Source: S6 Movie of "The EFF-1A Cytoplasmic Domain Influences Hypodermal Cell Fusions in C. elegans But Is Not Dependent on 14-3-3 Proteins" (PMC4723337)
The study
The authors work on C. elegans hypodermal (epidermal) cells, many of which are programmed to fuse into large syncytia such as hyp7 through the fusogen EFF-1. They ask whether the cytoplasmic tail of EFF-1A and the two worm 14-3-3 proteins, FTT-2 and PAR-5, have a role in these fusions.

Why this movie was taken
It follows one embryo carrying the ftt-2(n4426Δ) null allele. The embryo expresses AJM-1::GFP (white), which labels junctions between cells and which the authors use to follow cell fusion by the state of the cell borders. Single panel; each frame is a maximum-intensity projection of spinning-disk confocal sections 1 µm apart through the whole embryo, collected every 2.5 min. The clock printed in the frames runs from 0 to 185 min. In the matching figure anterior is left, with dorsal facing the viewer at first and up later. White arrows mark junctions chosen by the authors. Scale bar 10 µm.

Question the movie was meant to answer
In an embryo without FTT-2, how do the junctions between hypodermal cells behave over time, and where?

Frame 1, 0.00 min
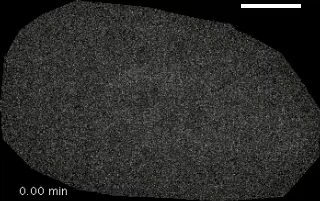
This *C. elegans* embryo is about to build and remodel its epidermis, a single sheet in which neighbouring hypodermal cells are sealed by apical junctions. AJM-1 sits in a belt within each junction, so AJM-1::GFP should outline every epithelial cell. In wild type, dorsal hypodermal cells interdigitate into one row while the sheet spreads ventrally to enclose the embryo. EFF-1 then merges many of them into hyp7: it must be on both contacting membranes, and as the fusion pore widens the shared border, with its AJM-1, disappears. A lost border therefore reports fusion, and a lasting one suggests that the cells stayed separate.

14-3-3 proteins bind phosphorylated partners and often control where they go, so FTT-2 could hold EFF-1 back or help deliver it. This null embryo tests whether borders vanish too early, too late, or between the wrong cells; PAR-5 remains and may partly compensate.

For now no junctional network can be detected: the embryo, about 53 µm long and still unelongated, gives only grainy, near-uniform signal with no continuous cell outlines. Most likely AJM-1::GFP has not yet accumulated at junctions above background, so this absence of borders cannot be read as fusion.

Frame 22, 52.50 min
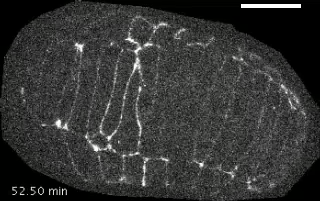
The hypodermis has assembled its junctions without FTT-2, confirming that the earlier blank signal preceded visible AJM-1 accumulation. Scattered AJM-1 specks appear by 10 to 17.5 min, broken outlines at 25, and mostly continuous borders by 35, brightening since. AJM-1 is probably being recruited in patches that join into belts.

The dorsal cells are already long and transverse when their borders appear, reaching between lateral rows that are probably seam cells, so much of the intercalation came earlier. One wedge-shaped cell is still finishing: from 35 to 52.5 min the fork at its tip moves about 4 µm toward the opposite lateral row, as expected for a cell pushing between its neighbours.

Strong borders lie mainly in the anterior dorsal region; the mid-dorsal sheet shows almost none and the posterior only faint ones. Early fusion could explain that gap, but no borders were seen there to disappear, so weak or late AJM-1 is equally possible. The bright anterior borders mostly persist, suggesting those cells remain unfused.

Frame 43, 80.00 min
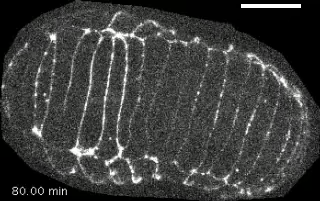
The first candidate fusion has started in the anterior dorsal hypodermis. One transverse border, the one the authors mark at 65 min, then reaches faintly to the lateral row at one end. By 70 min it stops short, and by 80 min about 6 µm of that end is missing while the rest stays clear. Its neighbours brighten and remain whole, so bleaching or general AJM-1 loss is unlikely. Probably an EFF-1 pore opened near that end and is widening along the contact, though local AJM-1 loss without membrane merger would look the same.

Elsewhere junctions are still maturing. Transverse borders have strengthened posteriorly and appear faintly mid-dorsally, so the earlier gap mostly reflected late AJM-1 accumulation, not early fusion.

Intercalation is finishing at the same time. The wedge-shaped cell now has a broad end at the opposite lateral row. Just behind it, another dorsal cell is pushing the other way: the fork at its tip is about 3 µm from the lateral row at 65 min and about 1.5 µm at 80. The anterior dorsal cells also lengthen from about 17 to 19 µm between lateral rows, consistent with the sheet spreading ventrally.

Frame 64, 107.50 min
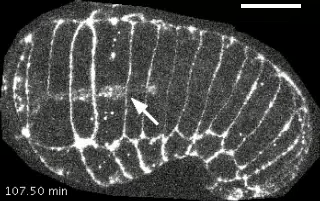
The anterior dorsal hypodermis now shows a second, more complete candidate fusion, so strong borders there meant "not yet fused" rather than fusion-resistant. The border the authors mark at 82.5 min is still continuous at 90, beaded and broken at 100, and by 107.5 reduced to scattered AJM-1::GFP puncta. Its two anterior neighbours stay bright, which again argues against bleaching. EFF-1 has probably merged these cells, leaving junction fragments that are still being cleared. FTT-2 therefore seems dispensable for losing this border, but timing needs a wild-type comparison.

The first candidate has nearly stalled: about 12 µm of its border persists after 27.5 min, so pore widening or junction removal differs between contacts. The next border posteriorly, marked now, is intact, and mid-dorsal and posterior borders have sharpened, consistent with AJM-1 still accumulating.

The ventral side has indented, indicating that elongation is starting, while the embryo rolls and brings one lateral row into view. The hazy midline band is probably AJM-1 in the deeper pharynx, included by projection.

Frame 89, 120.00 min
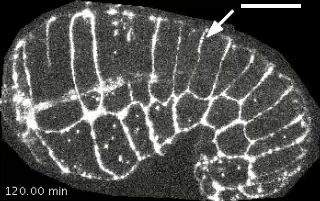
The anterior dorsal hypodermis is probably adding a third fusion, next to the second. The border intact at 107.5 min has opened mid-contact by 115, and the gap widens from about 4 to 6 µm by 120, leaving a stub at the lateral row and a dorsal clump. EFF-1 pores probably opened centrally and widened both ways, unlike the first candidate, where loss began near one end; initiation may not have a fixed site. With the earlier loss, three neighbouring cells may now share cytoplasm, though AJM-1 cannot show mixing.

The first candidate still moves slowly. Its border looks shorter, about 8 instead of 12 µm, but the roll turns its far end out of view; the gap between its free end and the nearer lateral row grows only about 2 µm. The adjacent posterior border stays whole and bright, and the border marked now is fainter midway but not clearly broken.

Lateral junctions, probably of seam cells, stay bright, so loss remains selective without FTT-2. The ventral indentation deepens as the embryo bends and rolls, consistent with ongoing elongation.

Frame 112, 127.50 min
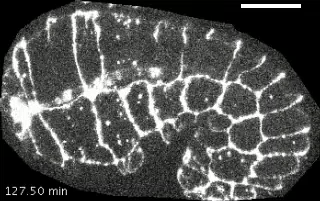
Fusion now spreads rapidly through the mid-dorsal hypodermis without FTT-2. Between 120 and 122.5 min two borders largely disappear: the bright one just behind the third fusion, and the faint one marked at 120. Each leaves a dorsal stub, with some clumps near the lateral end of the first. The border between them is still continuous at 125 but opens mid-contact by 127.5. Because it breaks after both neighbours, fusion is not a strict anterior-to-posterior wave; each contact probably fires when EFF-1 on its two membranes becomes active. If these losses are fusions, about six cells now share, or are joining, one syncytium, probably the growing hyp7.

The first candidate has not clearly advanced. Its visible border shortens from about 8 to 4 µm, but the gap from its free end to the nearer lateral row stays near 11 µm, so the roll, which carries the far end out of view, explains the change. The pair of borders behind it, and most posterior borders, remain continuous, and lateral junctions stay bright, so loss is still selective. Small ventral cell outlines come into view as the embryo rolls and bends further; this is probably exposure, not new junctions forming.

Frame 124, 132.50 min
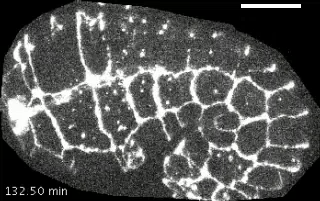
Fusion without FTT-2 now extends both ways along the dorsal hypodermis. The posterior border of the anterior pair thins mid-contact at 130 min, then opens by 132.5, leaving a dorsal clump and a lateral stub. Posteriorly, the nearer of the two borders marked at 130 is thin but still traceable then; by 132.5 it is mostly gone except for a dorsal clump and a faint lateral trace. The second marked border has faded toward its lateral end and may be following. If these are fusions, about eight cells now share, or are joining, the presumed hyp7.

Dorsal stubs from earlier losses round up into puncta, suggesting that AJM-1 fragments condense after the membranes merge, before they are cleared.

The pair's anterior border stays bright, separating the first candidate's cells from this syncytium. It could be a lasting boundary such as hyp6/hyp7, which in wild type fuse only in larvae, or simply a later fusion. Lateral, probably seam, junctions also persist, so loss remains selective.

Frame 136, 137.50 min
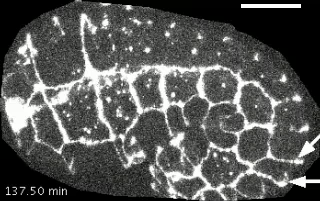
Fusion without FTT-2 has now reached the posterior dorsal hypodermis. The two borders marked at 135 min are still traceable then, but both break by 137.5. The more anterior one keeps a dorsal clump and a lateral stub with only faint specks between them. The next has lost about 3 to 4 µm from its lateral side while its dorsal part remains, so where loss begins again differs between contacts. The border that was fading at 132.5 is down to puncta. If these are fusions, about eleven cells now share, or are joining, the presumed hyp7. The two borders behind them, marked now, remain continuous.

In the older syncytium most lateral stubs have shrunk or gone, while dorsal puncta persist, so AJM-1 is probably cleared faster beside the lateral row. That row's dorsal edge stays continuous and looks smoother, as expected if merged cells now present a single margin to unfused seam cells. The bright anterior border also holds, still consistent with a lasting boundary or later fusion.

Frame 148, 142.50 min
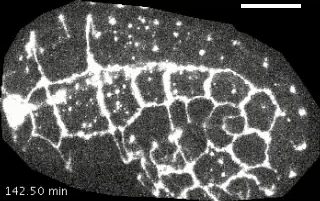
Fusion without FTT-2 now takes in another contact toward the tail. The more anterior of the two borders marked at 137.5 min opens mid-contact by 142.5, leaving a tapering stub at the lateral row and a dorsal clump about 2 µm beyond it. This again fits an EFF-1 pore opening away from both ends and widening. If it is a fusion, about twelve cells now share, or are joining, the presumed hyp7. The border behind it can still be traced from the lateral row, though it thins toward its dorsal clump, so its fusion is not established.

In the two contacts that broke by 137.5, the lateral remnants have shrunk to a short spur or gone. Their dorsal AJM-1 persists as a clump or a short curved piece, supporting slower clearance there.

The bright anterior border and the first candidate's roughly 3 µm remnant hardly change. Lateral junctions stay closed around the presumed seam cells, so loss remains confined to particular dorsal contacts.

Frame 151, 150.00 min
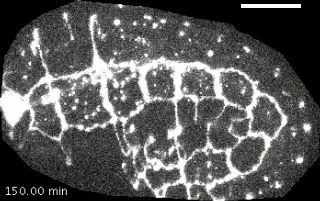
Fusion without FTT-2 appears to be finishing toward the tail. The posterior dorsal border left uncertain at 142.5 min is broken at 145, shrinks to a short lateral stub by 147.5 and is mainly puncta by 150, though rolling hides part of it. If it fused, about thirteen cells now share, or are joining, the presumed hyp7. Nearby, the previous contact's lateral stub disappears and its curved dorsal remnant gives way to a compact punctum, consistent with AJM-1 condensation before clearance.

The ventral hypodermis shows no sure sign of joining. Just ventral to the seam row, one border has a gap of about 1.5 µm only at 150, and its neighbour ends freely after roughly 4 µm, as it already did at 142.5. Both incomplete stretches lie where the body folds toward its tail limb, so the contacts probably dip out of clear view there; patchy AJM-1 or an early EFF-1 opening cannot be ruled out from these frames.

The bright anterior border and the lateral, probably seam, junctions persist, so dorsal loss is still selective.

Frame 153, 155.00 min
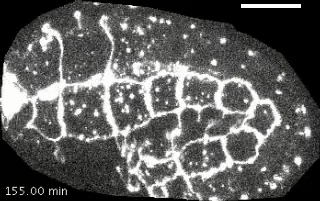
The embryo probably bends more tightly and rolls, with no clear new fusion. Its epidermis changes little by 152.5 min, then is abruptly distorted by 155: the cell row that hairpins around the posterior bend folds inward, and the ventral hypodermal cells between its two limbs are squeezed by about a third. In wild type, body-wall muscle begins to contract at around the two-fold stage (PMC7151205), so a brief contraction could explain such a fast change, as could continuing elongation. The presumed seam junctions deform without breaking, suggesting that they still hold mechanically without FTT-2.

The free-ended ventral border shortens to about 2 µm and its neighbour's gap looks wider, but compression and tilt could cause both. A small cell inside the bend loses its outline, probably by being tucked out of view. Ventral fusion therefore remains unproven.

Dorsally, the first candidate's remnant looks shorter, about 2.5 instead of 4 µm, while its bright neighbours bend but stay whole. Because the whole sheet is tilted and distorted at once, this does not show AJM-1 clearance.

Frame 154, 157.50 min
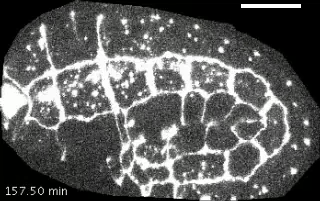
The embryo relaxes, so the distortion at 155 min was probably a brief muscle contraction or twitch; steady elongation would not reverse within 2.5 min. The lateral row unfolds, the ventral cells regain their width, the bent anterior dorsal borders straighten, and the small cell inside the bend regains its outline. The presumed seam junctions come through unbroken, supporting their mechanical integrity without FTT-2.

The free-ended ventral border returns to about 4 µm and the first candidate's dorsal remnant also to about 4 µm, which confirms that compression and tilt had shortened them in the previous view.

Several ventral borders now end freely, roughly along the crease between the two limbs of the bent body. They may dip into that fold, where deep signal is weak, which weakens the case for ventral fusion; in wild type, ventral P cells stay unfused in the embryo. Dorsally, no further border is clearly lost: the presumed syncytium holds only scattered AJM-1 puncta, and the bright anterior border persists.

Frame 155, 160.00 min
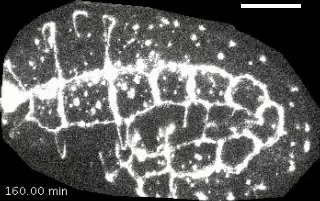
The embryo probably contracts again. As at 155 min, the seam row folds inward at the posterior bend, the ventral cells between its two limbs are squeezed by roughly a third, and the small cell inside the bend loses its closed outline. A repeat of this reversible distortion favours muscle twitching over elongation, though AJM-1 does not label muscle. The presumed seam junctions kink but stay continuous.

The ventral border that seemed to have a gap is now almost continuous, its two segments brought close together. A fusion pore should not re-close, so the gap was more likely this contact dipping into the body crease, which further weakens the case for ventral fusion.

Dorsally, no new border is lost. The bright anterior borders and the first candidate's remnant now end in hooks, probably deeper parts of the same junctions curving over the back or displaced as the embryo moved during the stack. The remnant therefore persists, while the presumed syncytium still holds only AJM-1 puncta.

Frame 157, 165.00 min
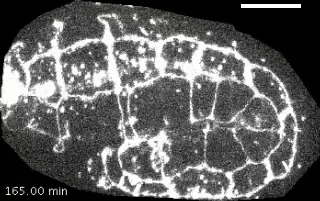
The embryo rolls and its bend opens, exposing ventral hypodermis that had been tucked away. The posterior bend stays compressed at 162.5 min, then between there and 165 the spacing between its two limbs more than doubles, to about 15 µm, while the lateral row shifts about 5 µm toward the back. A change this fast and large fits muscle-driven movement, not growth.

The exposed ventral cells keep their borders. The free-ended border now runs unbroken from the lateral row to a thin junction along the former crease, probably near the ventral midline, and the border that showed a gap at 150 min is also continuous. These contacts had dipped out of sight, so their gaps were not fusion. Without FTT-2, these cells stay separate, as expected if they are P cells.

The presumed seam junctions again stay closed. The dorsal hooks straighten by 162.5 and one reappears at 165, so they reflect movement or tilt. The first candidate's remnant is a short clump at 162.5 and then untraceable, but rolling hides that region, so its clearance is unproven.

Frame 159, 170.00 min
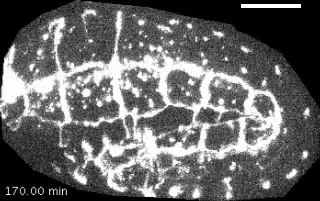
The embryo rolls its back into view and folds its ventral side in again. The body barely moves until 167.5 min, but by 170 the lateral row has shifted about 5 µm ventrally and the space between the two limbs of the bend has narrowed from about 15 µm to a few µm. This nearly reverses the opening at 165, so muscle-driven movement fits better than growth. The presumed seam junctions stay closed, and the ventral cells are compressed or tucked away, not fused.

The exposed back gives the best view yet of the outcome. Behind the bright anterior border, the dorsal hypodermis has no continuous borders around the bend and onto the tail limb, only AJM-1 puncta, as expected of one large syncytium. FTT-2 therefore seems dispensable for these fusions, and fragment clearance remains slow.

The bright border, straight again, still closes this territory anteriorly. A short hooked fragment ahead of it is probably the first candidate's remnant, so its disappearance after 162.5 probably reflected rolling, not clearance.

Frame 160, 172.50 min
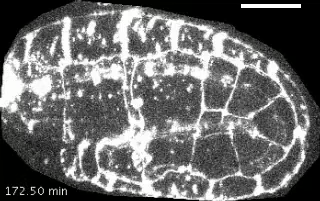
The embryo rolls back and opens its bend, giving the clearest view yet that the ventral hypodermis is unfused. Between 170 and 172.5 min the lateral row swings roughly 10 µm toward the back, and the space between the two limbs widens from a few µm to about 20 µm. This reverses the last movement and exceeds the opening at 165, so muscle contraction probably drives it again.

The opened ventral field consists of large, separate cells, probably P cells. Thin AJM-1::GFP borders run from the lateral row toward the presumed midline and fan out around the bend. Most are continuous, though the midline is patchy. Cells that looked like slivers in the crease are now broad, confirming that they were tucked in, not merged.

The presumed seam cells keep their borders on both limbs. Without FTT-2, then, there is no sign of ectopic fusion here. The dorsal syncytium and its bright anterior border have rolled out of view and cannot be judged.

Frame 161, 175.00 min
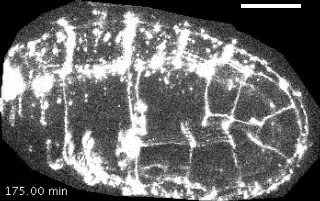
The embryo is probably moving while this stack is collected, so the new breaks in its junctions are better read as displacement than as fusion. One border on the tail limb appears as comb-like stripes, offset about 3 µm from the stub it joined at 172.5 min. Sections caught at successive positions would produce this, whereas EFF-1 fusion would open a gap in an otherwise straight contact. The thin junction near the presumed ventral midline also shifts about 2 µm toward the tail limb, and the tail's bright outlines rearrange, consistent with continued muscle-driven movement.

Most ventral cells keep their borders, including those fanning around the bend, so they still appear unfused without FTT-2. The presumed seam row's outline becomes ragged and doubled, and its dorsal edge breaks into specks. The thick borders between its cells persist, so motion is more likely than seam fusion, but its continuity cannot be confirmed here. Puncta along the back may include remnants from the dorsal syncytium, but the syncytium itself cannot be judged.

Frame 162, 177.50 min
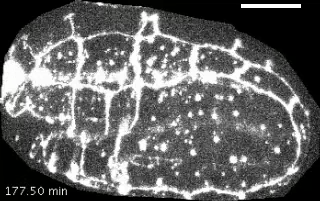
The embryo has rolled its back into view, showing the outcome of fusion without FTT-2 more fully than at 170 min. The ventral borders have not suddenly vanished. The row now nearest is probably the opposite seam row, because the dorsal territory lies on the side where ventral cells lay at 175. Such a roll within 2.5 min again fits muscle-driven movement.

Behind the bright anterior border, a field about 27 µm long has no continuous internal borders, only AJM-1 puncta, as expected of one large syncytium, probably hyp7. Smooth lateral junctions enclose it, scalloped along the far side. The thick seam-cell borders are crisp again, supporting motion as the cause of their raggedness at 175.

The bright border still separates this field from the anterior cells. Just ahead, a border ends freely about 7 µm from the row; it is probably the first candidate's remnant, foreshortened in earlier views. Its fusion therefore still seems incomplete, or its junction slowly cleared.

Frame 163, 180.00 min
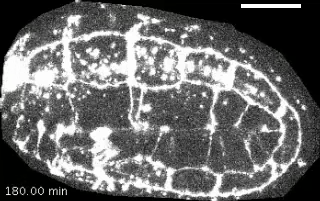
The embryo rolls its ventral side back into view, so the borders that now cross the field were not rebuilt inside the dorsal syncytium. Merged cells would not re-form this many junctions in 2.5 min, and the pattern again resembles the ventral hypodermis seen at 172.5. Muscle contraction remains the likely driver of so large and fast a turn.

Without FTT-2, the large ventral cells, probably P cells, still appear separate. Several AJM-1 borders run about 6 to 7 µm from the lateral row to a faint line along the presumed midline or body crease, others continue toward the row on the tail limb, and some fan around the bend. One pair encloses a slender, roughly 2 µm-wide cell. A few borders end freely, but earlier ones did so reversibly, so this is weak evidence for fusion.

Thick borders persist between presumed seam cells on both limbs. Near the tail, stacked bright stripes suggest movement during the stack, so junctions there cannot be judged. The dorsal syncytium and first candidate's remnant are out of view.

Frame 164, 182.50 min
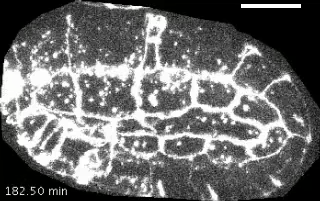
The embryo rolls again, probably driven by muscle contraction, and again brings what seems to be the opposite side into view, as at 177.5 min. The borders that faced into the bend at 180 have counterparts on the outer side of the nearest seam row. One pair there encloses a slender cell, about 2 µm wide, and others fan out around the bend. These are probably ventral P cells of the opposite flank, so without FTT-2 they appear unfused on both sides.

Between the two limbs, a strip roughly 18 µm long and 4 µm wide has only AJM-1 puncta and no borders across it. It is probably dorsal syncytium seen obliquely, though a crease hiding ventral borders could look similar. A short oblique border at its anterior end may be the persistent anterior boundary, but the angle leaves this uncertain.

The presumed seam cells remain separately outlined on both limbs. The narrow bright compartments near the presumed tail could be small tail cells or movement during the stack.

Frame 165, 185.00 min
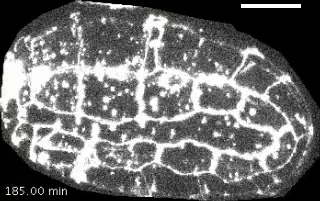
The embryo ends the recording with a little more of its back in view, where the dorsal hypodermis looks like one large syncytium. Since 182.5 min the strip between the two limbs has widened from about 4 to 6 µm. From the short border near its anterior part to the posterior bend, it runs about 23 µm with only AJM-1 puncta. Ventral borders lie on the outer side of both limbs, so the strip is more likely dorsal than a ventral crease. It is much narrower than the 17 to 19 µm field seen at 177.5, so part of the back is probably folded into the bend or tilted away.

The short oblique border has shrunk to a stub. It arises from the same thick seam-cell border as the anterior boundary did at 177.5, so it is probably the base of that boundary, with the rest out of view; whether it still crosses the strip cannot be judged.

Both presumed seam rows keep their internal borders, and the far row is now more fully outlined. The slender ventral cell and its neighbours also persist. Near the presumed tail, several closed outlines favour real small cells over motion.

Without FTT-2, then, extensive dorsal border loss proceeds while seam and ventral junctions persist. That suggests selective fusion, with PAR-5 possibly compensating, but subtle timing changes need a wild-type comparison.

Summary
The embryo builds an epidermal sheet joined by AJM-1 junctions, then dissolves selected borders, probably as EFF-1 merges cells into hyp7. Junctions are undetectable at 0 min and mostly continuous by 35, when the dorsal cells are already largely intercalated; the last visible tips finish around 80, and mid-dorsal and posterior borders sharpen later. The first candidate fusion opens anteriorly from about 70 min. A second border falls to puncta by 107.5, others open from 115, and loss spreads through mid-dorsal and posterior hypodermis by about 150, involving an estimated thirteen cells. This order is only roughly anterior to posterior. From 155, fast reversible distortions and rolling, probably muscle-driven, hide and expose different faces, and explain several apparent ventral gaps. By 170 to 177.5 min a long dorsal territory has no continuous internal borders, only AJM-1 puncta, while seam borders and most visible ventral borders remain. AJM-1 shows junction loss, not cytoplasmic mixing.

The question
The movie answers partly: clearly for where borders are lost, less so for timing. Without FTT-2, dorsal transverse borders open and vanish between about 70 and 150 min, mostly after 95. The 127.5 and 155 min frames show this loss, and 177.5 the border-free dorsal territory. One thick anterior border persists at least to 177.5. Seam cells stay separately outlined, and ventral cells, probably P cells, keep their borders, best seen at 172.5. I saw no convincing ectopic fusion. FTT-2 therefore seems dispensable for extensive, selective dorsal fusion. The study's other movies agree. In its wild-type embryo with a cytoplasmic reporter, the dorsal syncytium also grows both ways over roughly 50 min, and its anterior edge then stays sharp; in another ftt-2 null embryo the reporter spreads along the back, so cytoplasm does mix; in an eff-1 truncation most dorsal borders persist at a similar body shape. Single embryos with different reporters cannot exclude small timing changes or compensation by PAR-5.

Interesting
1. Border loss starts near one end of some contacts and mid-contact in others, and one border opened after both neighbours (127.5 min). Each contact may fire independently when EFF-1 becomes active on both membranes. I am moderately sure of the pattern, less of the cause. Image tagged EFF-1, AJM-1 and a membrane marker together, faster than every 2.5 min.

2. The first candidate's border loses about 6 µm by 80 min, then retreats only a few µm more; its later apparent shortening is mostly rolling, and a probable 7 µm remnant remains at 177.5, whereas others open within 5 min. Its pore may stop widening, or its junction may clear slowly. I am fairly sure of the delay, though not that it depends on FTT-2. Photoactivate a cytoplasmic marker in one cell, in mutant and wild type.

3. Junction stubs condense into puncta; lateral remnants clear before dorsal ones, and puncta persist to 185 min. Clearance may be local and separate from fusion, perhaps endocytic. I am fairly sure of the sequence, but the mechanism is a guess. Co-image DLG-1 and endosome markers, and perturb RAB-5 or dynamin.

